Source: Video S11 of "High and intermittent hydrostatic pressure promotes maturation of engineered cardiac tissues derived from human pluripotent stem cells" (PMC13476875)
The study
The authors build engineered cardiac tissues (ECTs) from cardiomyocytes, endothelial cells and mural cells made from human induced pluripotent stem cells, mixed with collagen I and Matrigel and cast in PDMS molds. They test how hydrostatic pressure and moving-fluid (dynamic) culture affect the tissues.

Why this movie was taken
It is one of the pacing tests. The ECT filmed had about 2 weeks of culture, then pressure training (50 kPa, 1 h/day for 3 days), then one more week of dynamic culture. It is a single transmitted-light view under a microscope, with no fluorescent marker. Printed labels say when electrical stimulation is off or on, and give the interval between pulses in ms (a shorter interval means faster pacing; 1000 ms is 1 Hz). Pulses are 30 V peak-to-peak, 4 ms wide. Frame interval and scale are not stated.

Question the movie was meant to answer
How does the tissue's movement behave without stimulation and at different pacing intervals?

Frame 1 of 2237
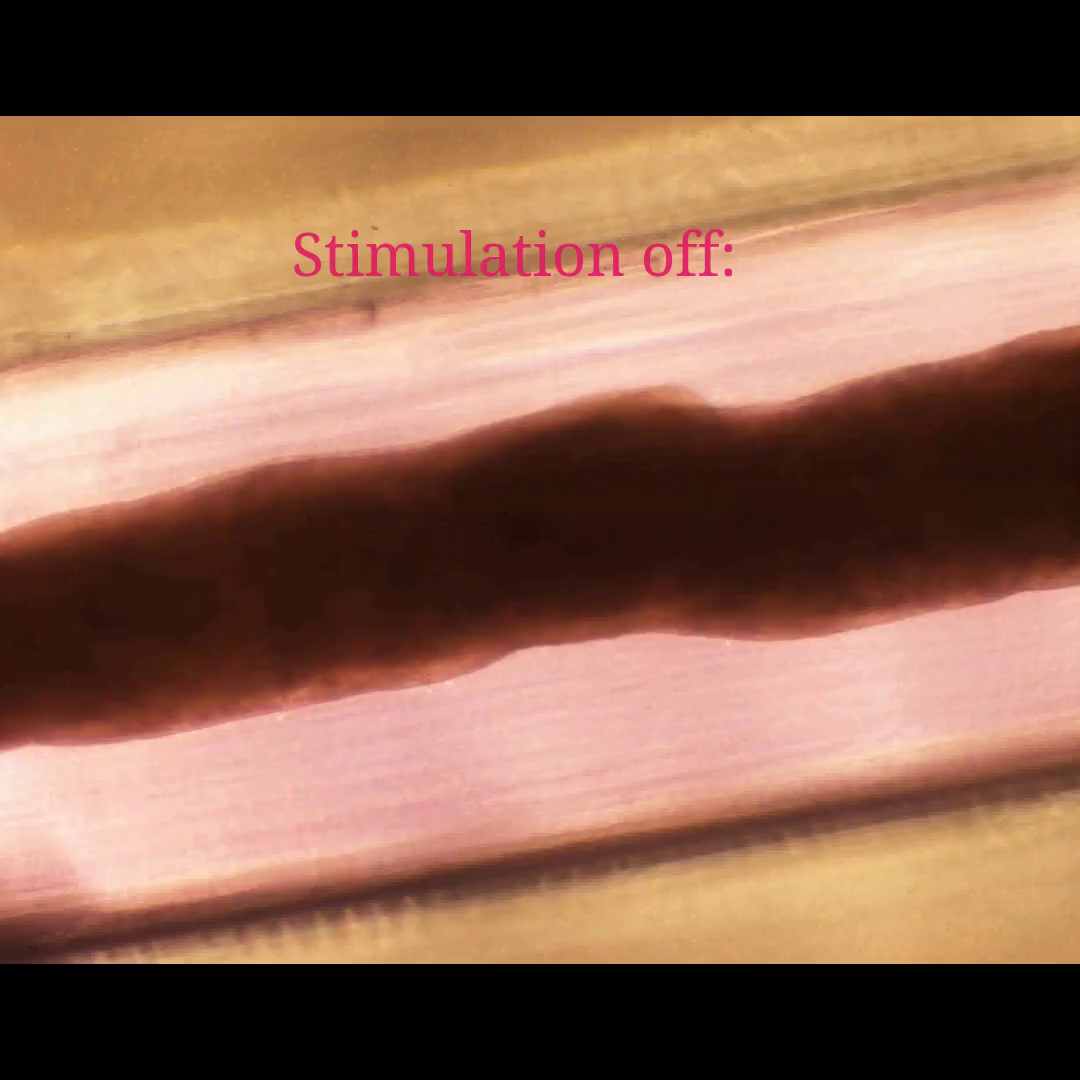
The engineered cardiac tissue is a dense cord of human iPSC-derived cardiomyocytes, endothelial cells and mural cells, suspended in its PDMS trough. In tissues like this, the cells pull on the collagen I and Matrigel during culture and compact it, which fits the clear fluid gap now separating the cord from both walls. The cord is thick and cell-rich enough to block most of the light, so only its thinner margins transmit; individual cells and sarcomeres cannot be resolved, and contraction must be read from shifts of the edge. Its uneven outline, with a shoulder and a notch on one side, probably reflects uneven compaction, and gives useful landmarks for those shifts.

In iPSC-derived cardiomyocytes generally, spontaneous depolarisation opens L-type calcium channels, calcium release from the sarcoplasmic reticulum engages the myofilaments, and gap junctions spread excitation so the tissue shortens as one. Field pulses can take over this rhythm if each arrives after the cells have recovered excitability. Shortening the interval will test that recovery, along with calcium cycling and relaxation.

For now stimulation is off, so any beat would have to come from the tissue's own pacemaking. A single frame cannot show whether the cord is resting, contracting or quiescent.

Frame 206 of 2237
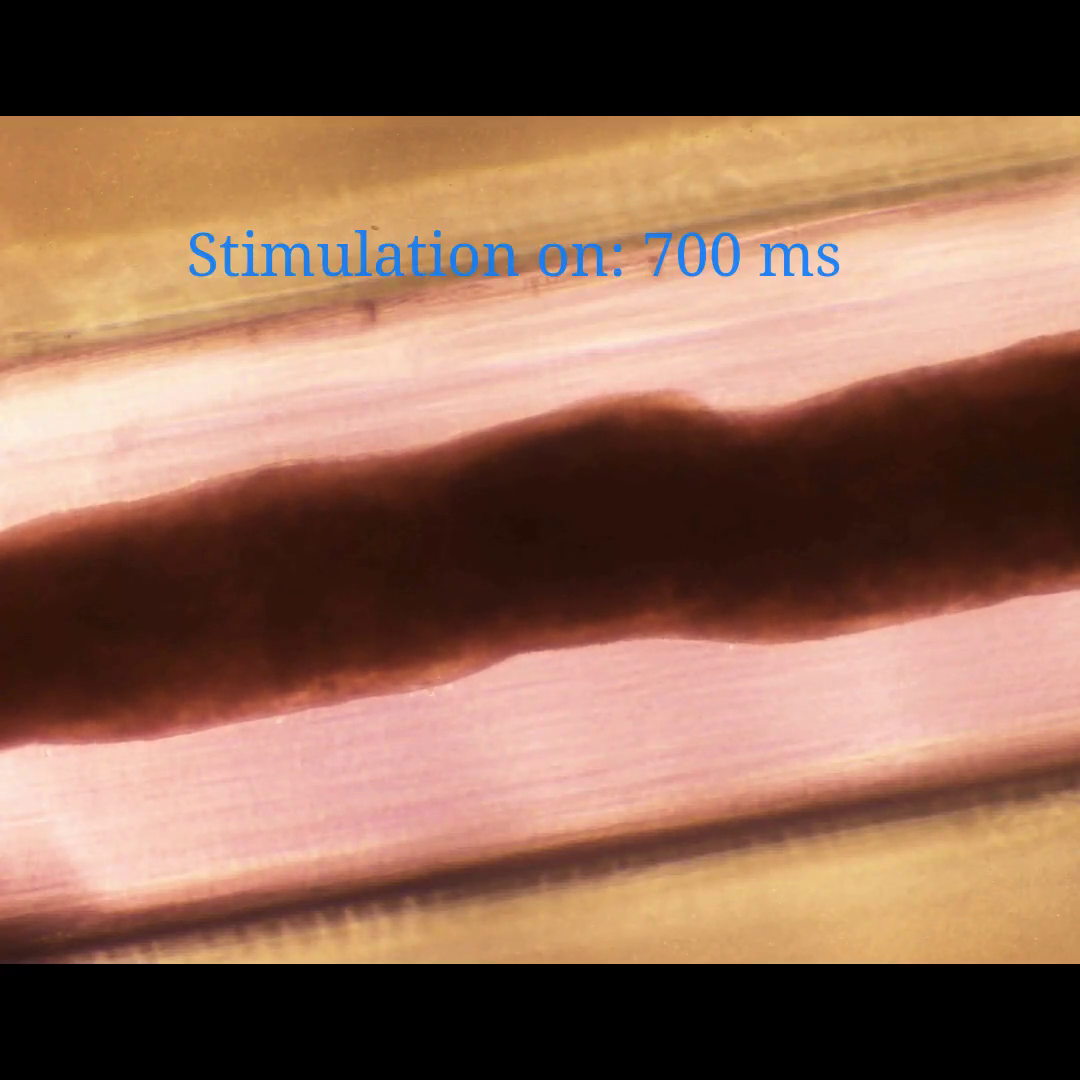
The cardiomyocytes beat on their own while stimulation is off, in brief contractions separated by complete rest. The cord swings away from its notched side three times, peaking near frames 33, 103 and 158, while the trough walls stay still. Between swings it holds one position, nearest the notched side, so that is its relaxed shape. Some cells are therefore probably pacemaking: iPSC-derived cardiomyocytes often keep an immature phenotype with little stabilising inward-rectifier current. The gaps of about 70 and 55 frames show a slow, uneven rhythm.

Both margins move together by 2–3% of the cord's width and the width hardly changes, so shortening or uneven anchorage probably pulls a bent cord sideways. Most of the cord moves; only the far end of the opposite half barely does. In the second and third beats the shoulder and the tissue beside it in the opposite half move before the rest, which would fit excitation starting there and spreading, though bending could contribute.

A fourth contraction starts just before the 700 ms label (about 86 pulses per minute) appears, and the next follows about 18 frames later, with the cord displaced now. In both, the length of the cord beyond that still end shifts together from the start, as field pulses should produce, so pacing probably began slightly before its label. Two beats do not yet prove capture.

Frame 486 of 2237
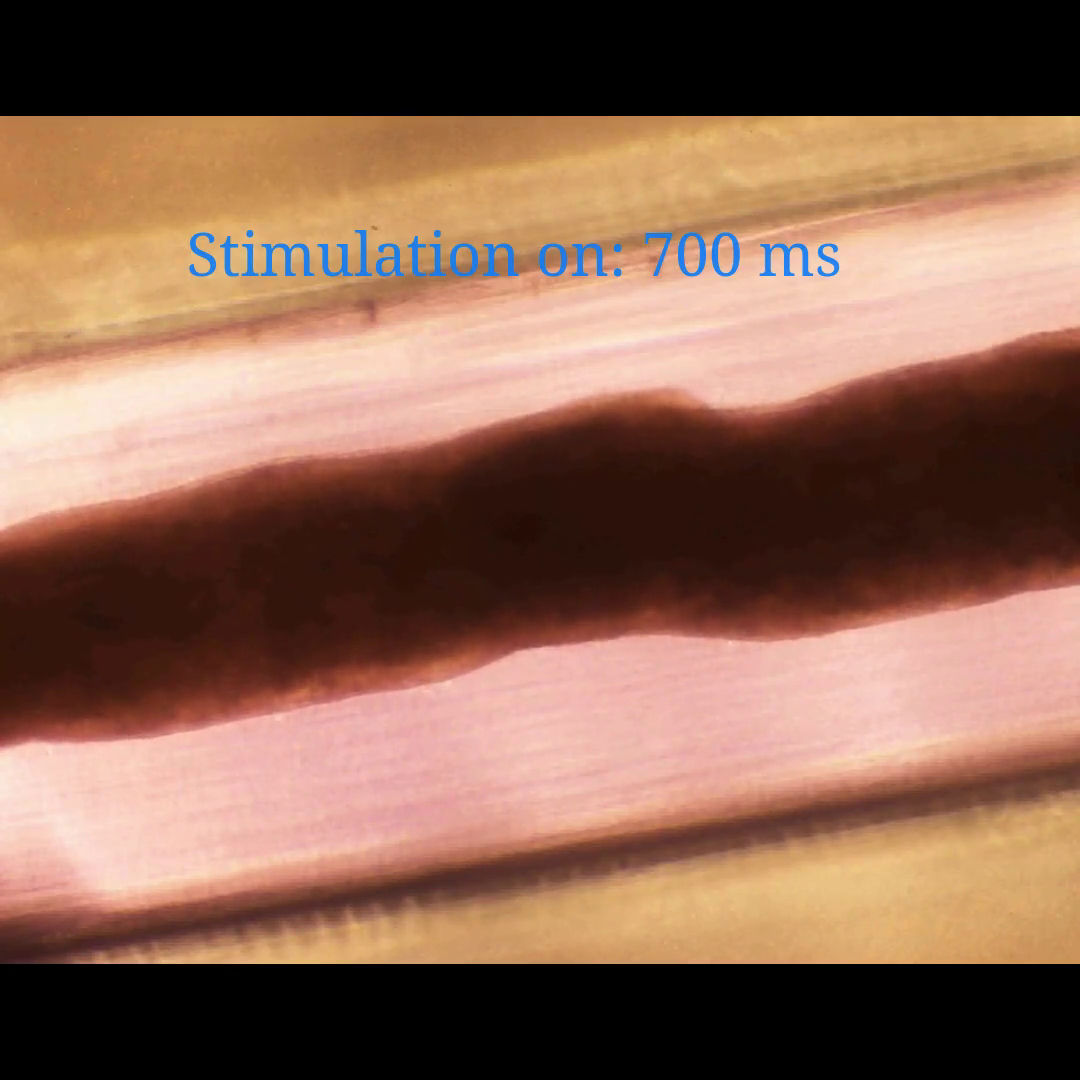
The cardiomyocytes contract regularly throughout this stretch of 700 ms pacing and relax fully between beats. After two uneven beats at the start, the cord swings away from its notched side about every 21 frames, by about 2.5% of its width each time, and returns to its unpaced resting position before the next swing. Both margins move together, the trough walls stay fixed, and the stroke neither grows nor fades.

A spacing of 21 frames is 700 ms if the movie plays in real time at 30 frames per second. Other pacing recordings from the same study support that rate: their tissues beat every 30, 27, 24 and 21 frames at labelled intervals of 1000, 900, 800 and 700 ms. The tissue therefore most likely answers every pulse. A 2:1 response at half that frame rate would need the same block at every pacing rate, which is unlikely, because block normally appears only as the interval shortens.

The cord shifts nearly as one at each beat onset, apart from the still far end of the opposite half, as expected when the field excites the whole tissue at once. Full return to rest suggests that SERCA and the sodium-calcium exchanger clear calcium well within this cycle, leaving no visible residual tension.

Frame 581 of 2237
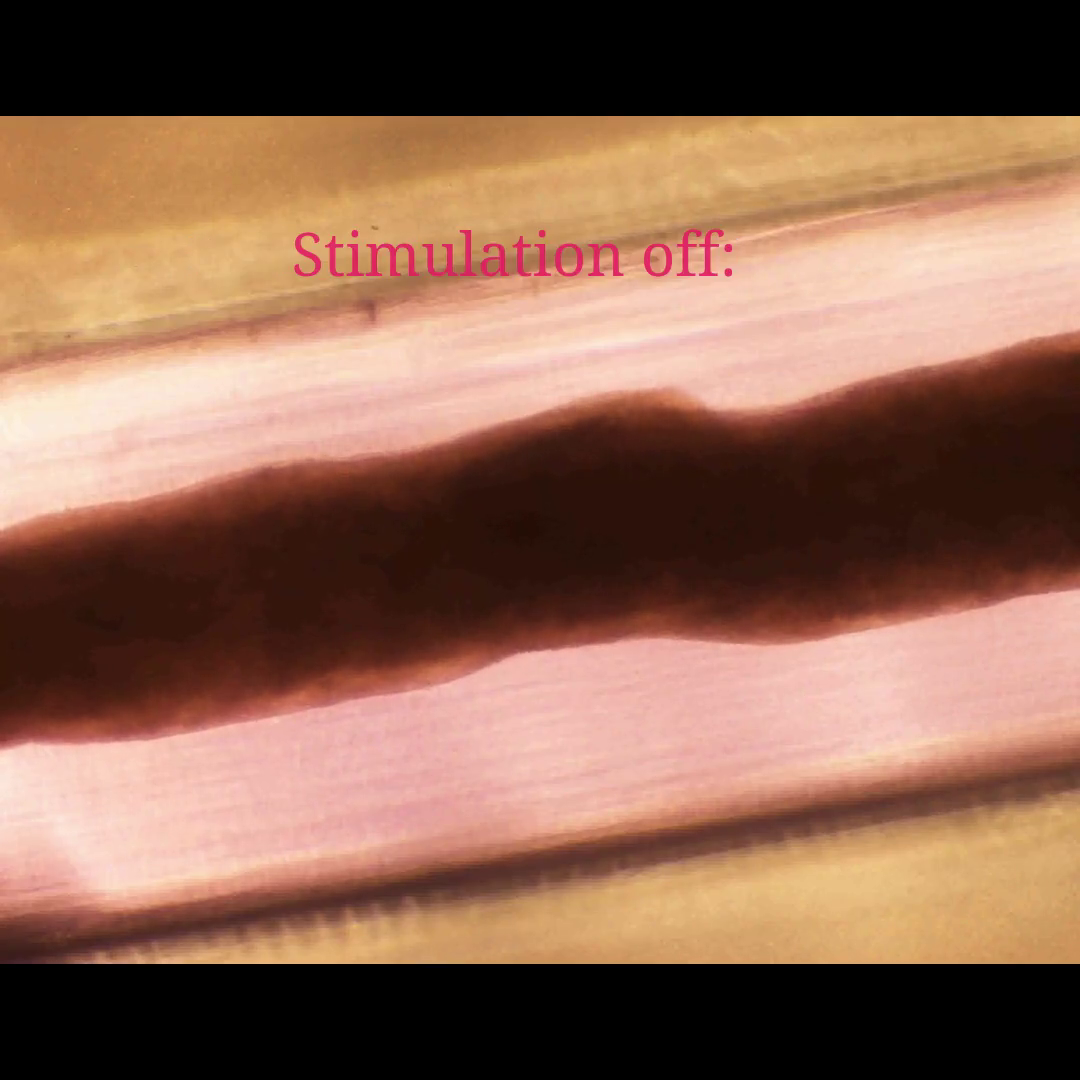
The cardiomyocytes finish the 700 ms train, pause, and then beat again on their own. The last two paced contractions peak near frames 501 and 523, at the train's 21-frame spacing. As the label turns off, the cord returns to its resting position on the notched side within about four frames and stays there for roughly 45 frames, so relaxation is complete and the train leaves no contracture.

An unpaced contraction then begins near frame 573 and peaks about five frames later; the cord is just past that peak now. The shoulder and the neighbouring part of the opposite half lead, and the tissue beyond the notch follows within about four frames. That order, seen before pacing but not during it, again fits a pacemaking focus near the shoulder.

The first spontaneous beat comes about 55 frames, or 1.8 s at 30 frames per second, after the last paced one. In pacemaking cells generally, faster driving loads sodium, and the Na⁺/K⁺ pump's outward current can delay the next depolarisation (overdrive suppression). Here the pause is no longer than the 55- to 70-frame gaps before pacing, so none is evident at this rate.

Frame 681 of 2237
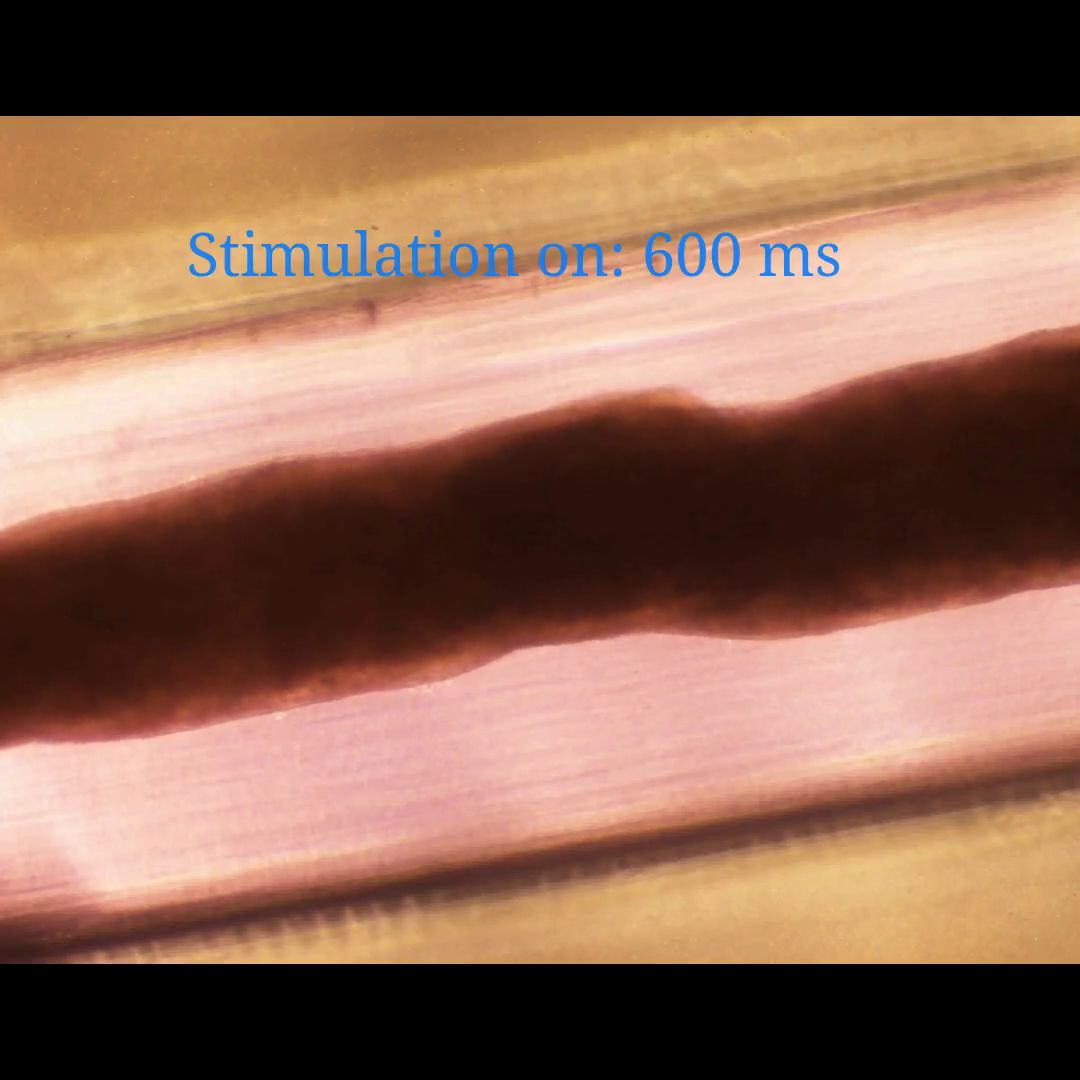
The cardiomyocytes keep their slow spontaneous rhythm until the next train. The cord finishes relaxing from the last beat, rests on its notched side, contracts again near frame 629, about 51 frames later, and returns to the same rest. The swing is as large as before pacing, and the trough walls stay still. The shoulder and the adjoining opposite half move first again, with the tissue beyond the notch following, which strengthens the idea that this rhythm starts near the shoulder.

A further contraction near frame 673 differs. It begins, while no label is shown, with the cord moving almost all at once and even its usually still far end shifting a little, and the 600 ms label (about 100 pulses per minute) appears during it. It is therefore probably the first driven beat, with the pulses starting a few frames before the label.

The cord is relaxed again now. The shorter interval leaves less time for refilling calcium stores and relaxing, but 700 ms left full rest between beats, so there is time to spare.

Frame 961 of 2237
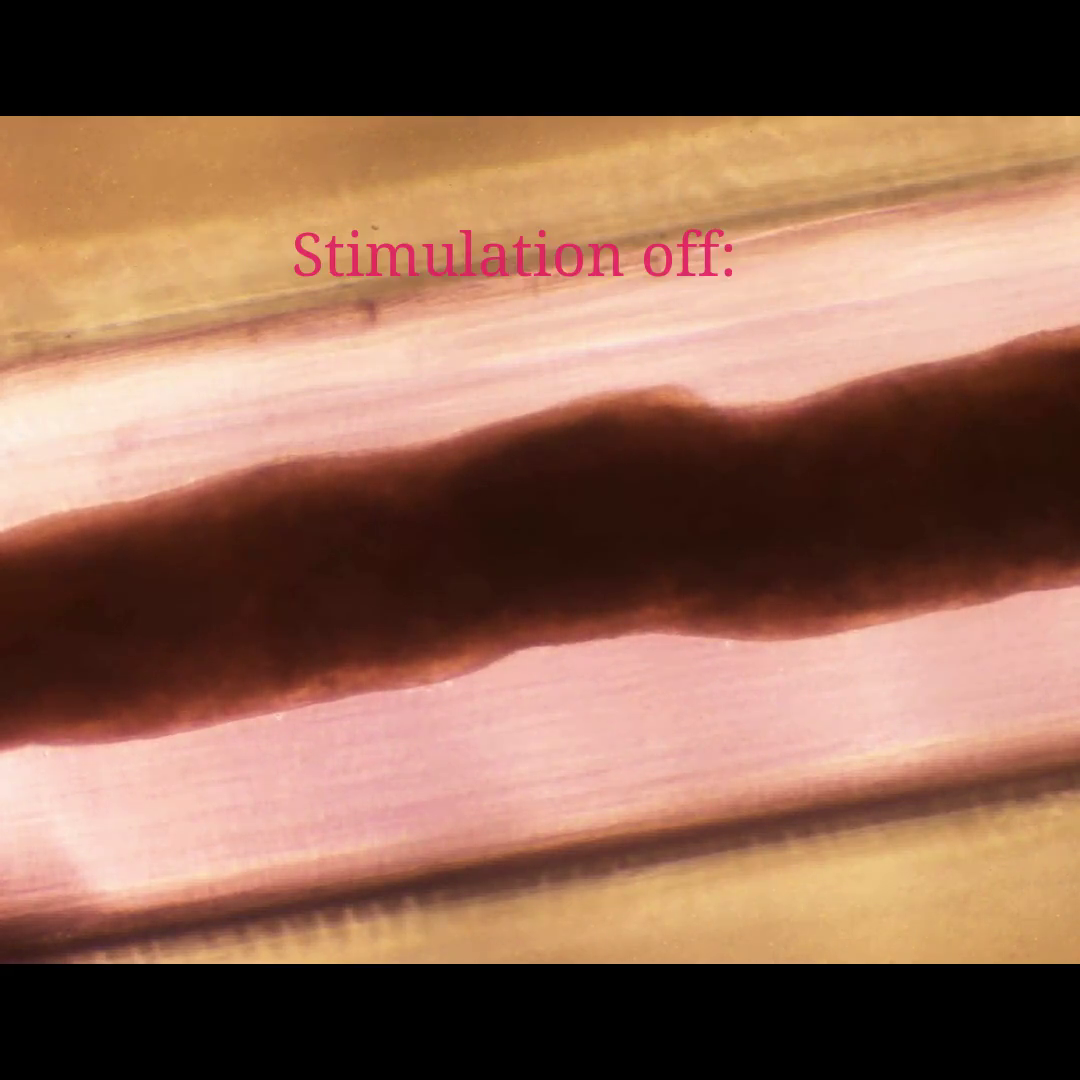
The cardiomyocytes follow the 600 ms pulses. The cord contracts every 18 frames, about fourteen times in this train, swinging away from its notched side by about 2.7% of its width. The spacing has shortened from 21 to 18 frames, exactly in the ratio of 700 to 600 ms, so the pulses set the rhythm; at 30 frames per second this is one beat per pulse. The trough walls stay fixed and the width hardly changes.

Between beats the cord comes back almost to rest. The low points drift away from it very slightly as the train goes on, by well under a tenth of the stroke, and most of that offset is gone once beating stops. A trace of unfinished relaxation would fit, since SERCA and the sodium-calcium exchanger have less time to clear calcium, but a small baseline drift could look the same. Beat size is maintained, so there is no sign that shorter refilling of calcium stores weakens contraction.

The last paced beat peaks near frame 930, about 25 frames before the label turns off, and the cord rests from then on. The pulses probably stopped before the label did, as they seemed to start before it; loss of capture at the end is less likely.

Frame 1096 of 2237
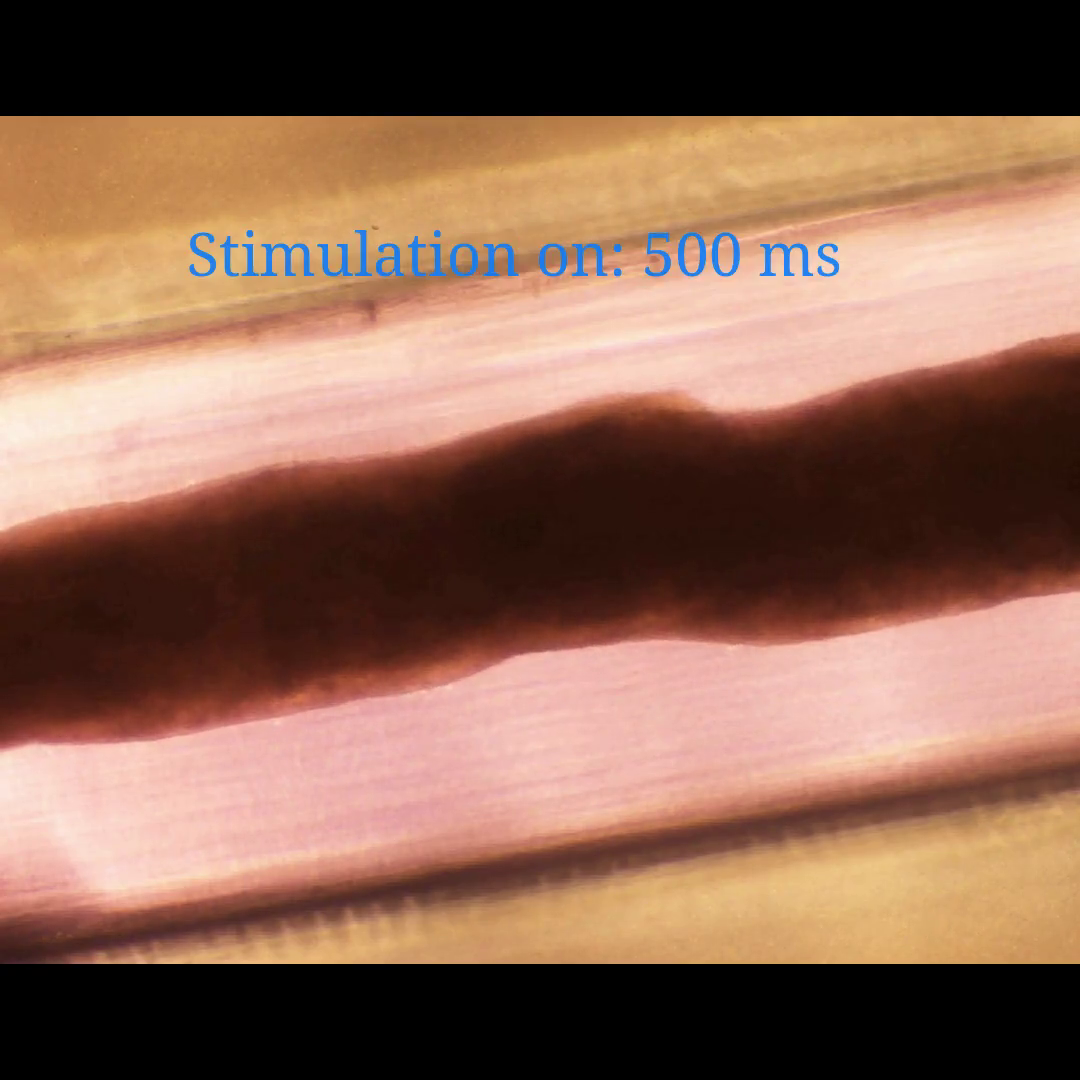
The cardiomyocytes return to slow spontaneous beating after the 600 ms train. The cord makes two full-sized excursions away from its notched side, peaking near frames 1001 and 1061, and rests fully between them while the trough walls stay fixed. In both, the shoulder and the adjoining opposite half lead and the tissue beyond the notch follows, so the same region probably starts these beats. Relaxation is complete when beats are widely spaced.

The first of them comes about 72 frames, or 2.4 s, after the last paced beat, compared with about 55 frames after the 700 ms train. Overdrive suppression would predict a longer pause after faster driving, and this goes in that direction, but unpaced gaps of up to 70 frames occurred before any pacing, so it is only a hint.

Pacing is now set to 500 ms, 120 pulses per minute, and the cord is already displaced. This contraction comes about 36 frames after the last spontaneous one and starts along the opposite half, including its usually still end, and not at the shoulder. It is therefore probably the first driven beat.

